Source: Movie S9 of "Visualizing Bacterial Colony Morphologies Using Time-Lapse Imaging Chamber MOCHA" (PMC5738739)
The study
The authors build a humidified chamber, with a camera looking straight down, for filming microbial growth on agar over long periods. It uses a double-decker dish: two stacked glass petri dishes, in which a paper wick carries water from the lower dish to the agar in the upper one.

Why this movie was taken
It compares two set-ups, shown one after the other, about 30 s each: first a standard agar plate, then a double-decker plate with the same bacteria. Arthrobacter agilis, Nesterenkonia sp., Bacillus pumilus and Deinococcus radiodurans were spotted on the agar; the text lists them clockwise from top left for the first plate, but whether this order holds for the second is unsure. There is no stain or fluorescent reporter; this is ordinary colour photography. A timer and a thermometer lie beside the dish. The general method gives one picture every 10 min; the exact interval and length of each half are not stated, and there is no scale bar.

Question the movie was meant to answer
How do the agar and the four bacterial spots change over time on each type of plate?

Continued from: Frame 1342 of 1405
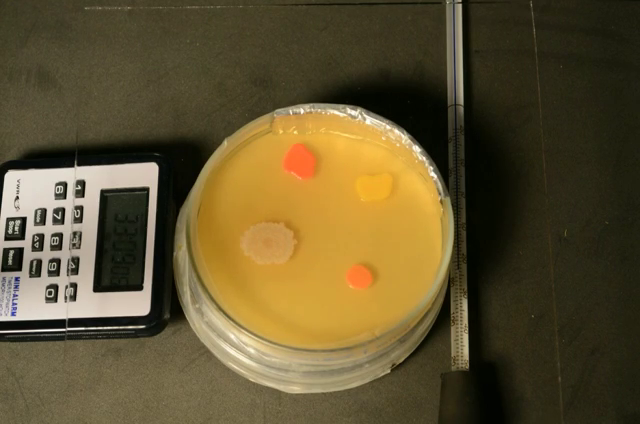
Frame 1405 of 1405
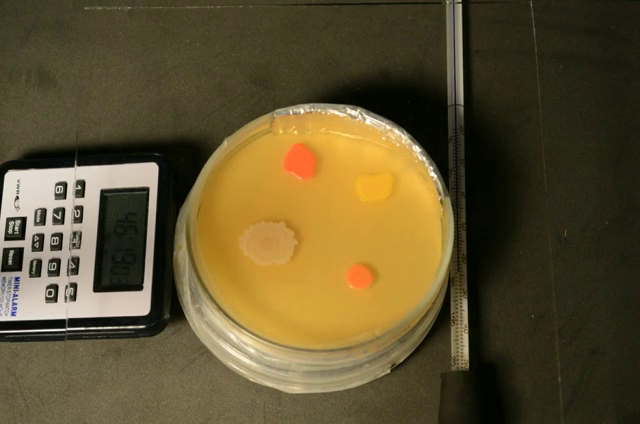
The pale population, probably Bacillus, is slowing at its edge but still advancing as the movie ends, from about 133 to 146 h on the wicked plate. Its mean radius grows by about 3%, at a little over half its earlier pace, and its teeth keep the same pattern. Nutrients around the rim may be running low, or more edge cells may be leaving growth, but it has not come to rest.

Its brown core and ring keep fading into a more even interior, so the starved centre is still changing, perhaps by thickening, sporulation or lysis. The yellow colony may still be widening slightly, and the orange one reddens a little; the pink-red one holds.

At the same age the standard plate carried dull, long-stationary colonies. Here the gel stays even with no dulling front. The wick therefore probably kept the gel hydrated and prolonged growth, most clearly in the pale and yellow populations, but one plate of each type cannot exclude differences in gel depth or inoculum.

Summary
Each spotted population draws water and nutrients from the gel and oxygen from the air. It first fills its drop's footprint, then spreads only if its edge cells keep growing. On the standard plate, Bacillus pumilus (by the listed order) was dense by about 13 h and the other three by about 37 h. They then widened only by some 4-12%. The gel began to darken on the Bacillus side at about 40-50 h, and a dulling front crossed the plate, half-dulling Bacillus by about 54 h, Deinococcus by 61 h, Nesterenkonia by 71 h and Arthrobacter by 86 h, and reaching the far gel by about 100 h, probably as the gel dried and thinned. The dull colonies then stayed stationary to about 145 h.

On the wicked plate, three colonies appeared by 28 h and a yellow fourth was dense by 45-53 h. Pink-red, orange and yellow pigments are probably carotenoids; the orange colony reddened through most of the run. The pale colony, probably Bacillus, widened throughout with a toothed rim, slowing to a little over half its pace after about 133 h, and the yellow one also widened. Its gel stayed even, presumably because the wick replaced lost water.

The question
The movie answers clearly how the two plates looked over time, but only partly why they differed. On the standard plate, the colonies grew, stopped close to their footprints and became dull with the gel (frames 181-463), then barely changed (frames 463-709). On the double-decker plate, the gel stayed even and the colonies distinct, while the pale and yellow colonies spread for days (frames 841-1405). Frames 463 and 1057 make the contrast plain, although they are about 96 and 74 h old. Early growth was similar, so the difference is mainly late. Drying is the best explanation of the front: all four species dull by a similar fraction, a dark line appears at the gel's edge, and stray room light is mirrored as a sharp band on the fresh gel but mostly returns diffuse and grainy from the old gel. Still, the movie measures neither water nor gel thickness. There is one plate of each type, and lighting, layout, perhaps gel depth and inoculum differ, and species positions on the second plate are unconfirmed.

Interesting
First, the pigmented colonies look much more vivid on the wicked plate, with a pink-red one by 24 h, while the Arthrobacter-listed colony on the standard plate turned yellow, then brown. Hydration may favour carotenoid synthesis, or labels may be swapped. I am sure of the difference in appearance, but not of its cause, as lighting differs. Identify the colonies by 16S sequencing, then extract pigment per cell at matched gel water content.

Second, the pale colony has a darker centre by about 53 h, which narrows to a brown core with a ring by about 103 h and fades by 146 h. Starved cells may sporulate, lyse or thicken. The pattern is fairly certain, its meaning is not. Sample core and rim for heat-resistant spores, live/dead staining and colony height.

Third, a small pale outgrowth on the Arthrobacter-listed colony enlarges from about 62-65 h and stops at about 83 h, just as the front reaches the colony. The timing suggests that water ended its growth, with low confidence. It could be a pigment-loss variant or a contaminant. Restreak and sequence it beside the parent colony, and repeat with the front held off by added water.

